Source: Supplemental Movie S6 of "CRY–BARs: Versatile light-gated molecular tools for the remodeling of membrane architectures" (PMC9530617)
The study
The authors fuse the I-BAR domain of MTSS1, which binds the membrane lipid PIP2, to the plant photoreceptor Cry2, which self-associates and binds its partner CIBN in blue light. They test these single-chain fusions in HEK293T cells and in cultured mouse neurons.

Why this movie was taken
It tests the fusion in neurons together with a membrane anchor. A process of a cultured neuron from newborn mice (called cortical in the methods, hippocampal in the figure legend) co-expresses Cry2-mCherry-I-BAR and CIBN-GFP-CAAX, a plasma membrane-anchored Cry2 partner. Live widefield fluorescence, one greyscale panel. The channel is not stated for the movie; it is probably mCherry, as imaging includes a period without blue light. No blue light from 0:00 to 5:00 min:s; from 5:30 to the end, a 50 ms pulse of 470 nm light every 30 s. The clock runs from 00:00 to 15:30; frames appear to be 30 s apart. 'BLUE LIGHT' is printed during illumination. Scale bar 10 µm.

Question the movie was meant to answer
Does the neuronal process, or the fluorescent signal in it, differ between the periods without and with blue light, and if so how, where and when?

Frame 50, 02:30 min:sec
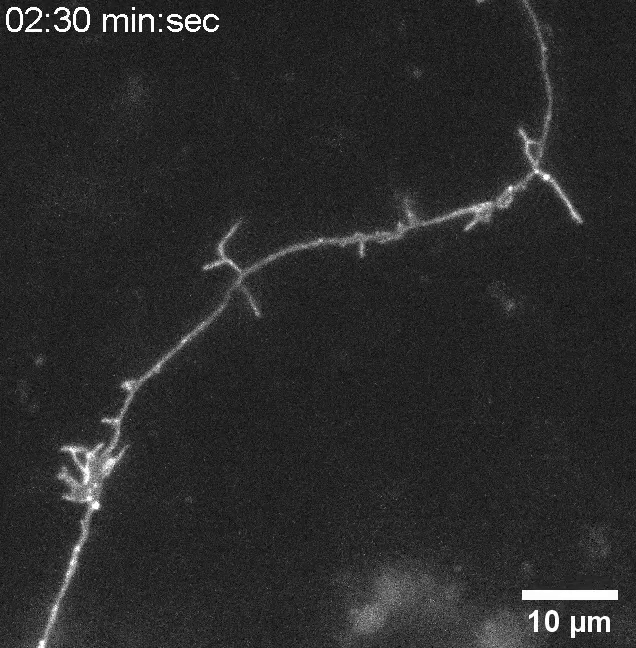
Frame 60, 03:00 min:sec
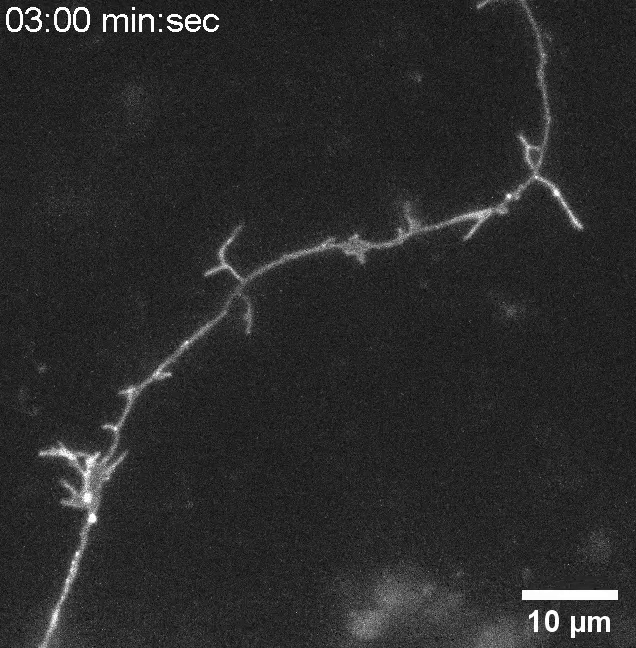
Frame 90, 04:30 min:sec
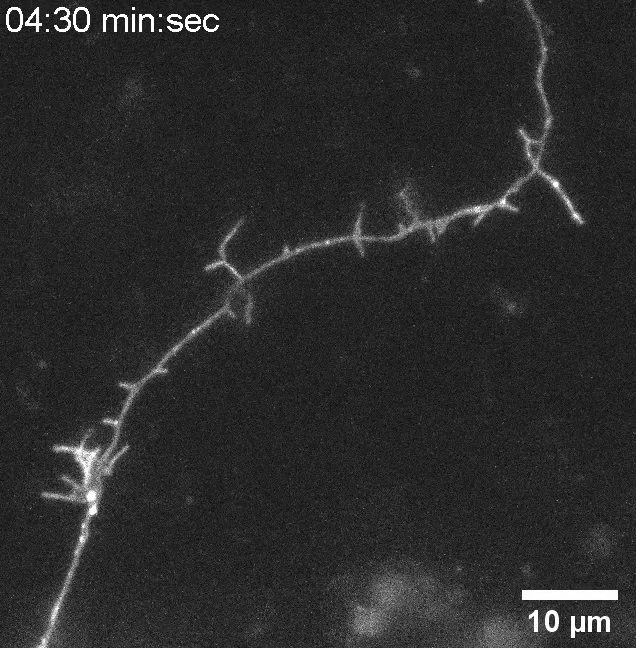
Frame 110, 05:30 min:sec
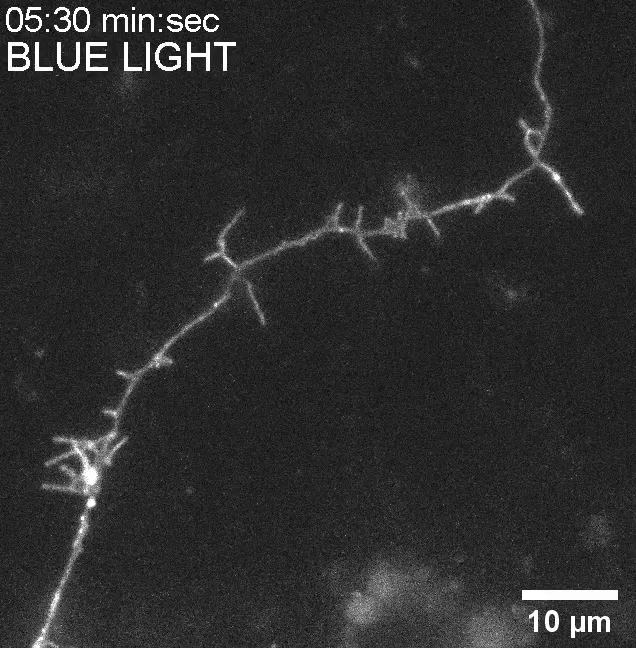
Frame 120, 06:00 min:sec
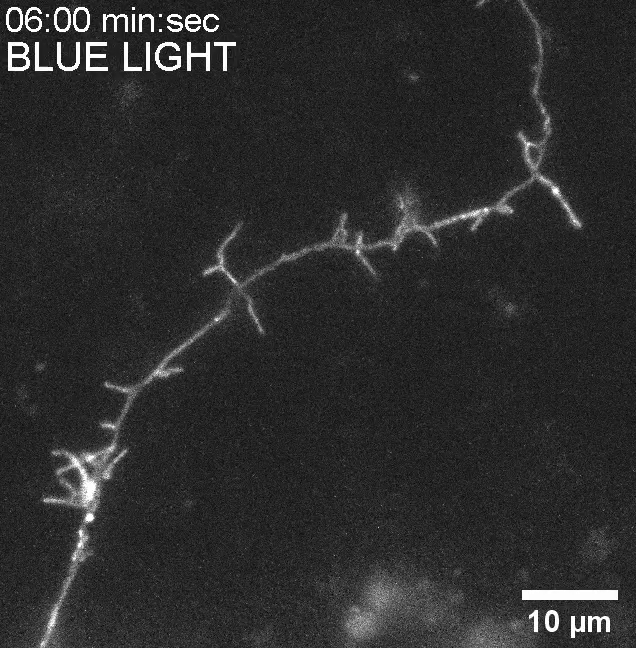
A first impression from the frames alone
The process carries more side filopodia under pulsed blue light, but the rise begins in the dark. Seen: my counts run from about 8-9 early in the dark to about 12 late in the dark, 17 at 06:00, near 20 at 14:00 and 16 at the end, while individual filopodia still grow and retract. Known: I-BAR domains bind PIP2 and favour outward membrane bulging. Inference: light-recruited I-BAR may raise initiation without stabilising single filopodia. The pre-light rise means a slow drift or the effect of imaging is also possible.

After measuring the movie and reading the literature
Neuron filopodia increase before blue light starts
In one filmed neuron branch, thin side filopodia become more numerous, but roughly a third of the whole rise (27-61% depending on how it is measured) comes before the blue light is switched on, and no clear jump marks the switch, so this film alone cannot credit the light.

First, what is missing: there is no dark-only neuron, no I-BAR-free movie and only one process in this movie, so the cause of any rise cannot be tested here.

What is seen is that the process in Movie S6 (1 of 1) gains side filopodia, and the gain begins before blue light. Counting tips outside the fan in all 31 images gives 13 in the first two minutes, 19 late in the dark, 27 on average in light and 28 at the end; total side length goes 41, 54, 74 and 83 µm. The dark rise holds in 6 of 6 combinations of threshold and measure after allowing for autocorrelation. Between 27 and 61% of the whole rise precedes light. It is strong between fan and branch point and weak beyond it.

Does light change the course? A step at light onset is not resolved in 6 of 6 fits. Slope does not increase in any, and falls clearly in 2. Yet light values exceed late dark values in all six, and for tip number a model with a change at 05:30 beats a straight line in 2 of 6. A dark line drawn from its low point fits 08:30 but overshoots badly by 15:00. So a modest light effect is possible and a rising baseline hides it. Blurring lowers counts, so softening does not make the rise, though refocusing may expose some filopodia.

Movie S7, without the anchor, also gains traced length in the dark, but its endpoint number does not. This counts against a general rise in filopodium number. S8 is too coarse to count.

The paper says light lengthens protrusions. Fig. 10C measures ten neurons per group, with I-BAR + CIBN above Cry2-mCh + CIBN. That supports an I-BAR contribution across neurons, but has no dark-only group and no filopodium number. Supplemental Fig. S3A uses this process; its two panels look most like 01:30 and 08:30, so about half their difference may predate light. This is a visual match.

Best reading, about 55%: slow drift plus an unresolved light effect. Mg-free saline, prior exposure or dark-active I-BAR are possible causes, all untested. The nearest other paper found that light recruitment of whole MTSS1 did not raise initiation. The observation is confirmed for this process; light-driven initiation is undecided.

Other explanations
1. Light-recruited I-BAR adds filopodia on top of the drift (about 25%). For: light mean above late dark in 6 of 6 measures; step estimates positive in most; Fig. 10C I-BAR + CIBN above Cry2-mCh + CIBN, p=0.04. Against: step interval includes zero in 6 of 6; slope does not increase; whole MIM/MTSS1 recruitment by light failed to raise initiation in wild-type neurons. Fig. 10C also gives n.s. for I-BAR + CIBN against Cry2-mCh without CIBN.
2. Generic effect of imaging or blue light independent of I-BAR (about 12%). For: 553 nm imaging runs in the dark too. Against: Cry2-mCh controls shorten on average; that is length, not number, and no dark-only group exists.
3. Focus or detection as sole cause (about 8%). For: softening and blob change; S7 dark rise in length without endpoints could be contrast. Against: blur lowers the count, new filopodia are plain by eye.
4. Dark recovery after earlier blue exposure: untested part of the best reading; HEK retraction recovers in the dark (Fig. 4 legend).

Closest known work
PMC9998662 (opened) is nearest apart from the source: in cortical neurons, light recruitment of MIM-iLID to the membrane failed to promote filopodium initiation in wild-type cells (data not shown); EVL recruitment with MIM raised initiation, with more events already at baseline. Same: MTSS1, optical recruitment, filopodia, raised baseline activity. Different: whole MIM and iLID, not the isolated I-BAR domain with Cry2. 
PMC9530617 (source, opened): reports length gain with light; no dark trend in number. 
PMC1995039 (opened): leptin raises filopodial density within 10 min; same time scale, different stimulus. 
PMC7544189 (opened): dendritic protrusions form and vanish during 10 min of imaging; no light tool. 
PMC6946540, PMC10320947 (search listings only): blue-light gene changes in neurons; optoRET filopodia-like protrusions. 
Left as new: only that this one published process was already gaining filopodia before light, and that its figure pair probably includes that period.

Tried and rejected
First counter kept only the largest connected piece and lost the fan and shaft ends at high threshold; replaced. Birth and death rates dropped because of arc misregistration at 0:30, 2:00, 12:30, 14:00. Display-gain change rejected. Blur as a maker of extra filopodia rejected numerically. A sharp response at 05:30 was looked for and not resolved. My earlier wording 'about half before light' was narrowed: it holds only up to about 08:30, or for one threshold. Searches for dark drift with Cry2 tools in neurons found none, which is weak evidence of absence.

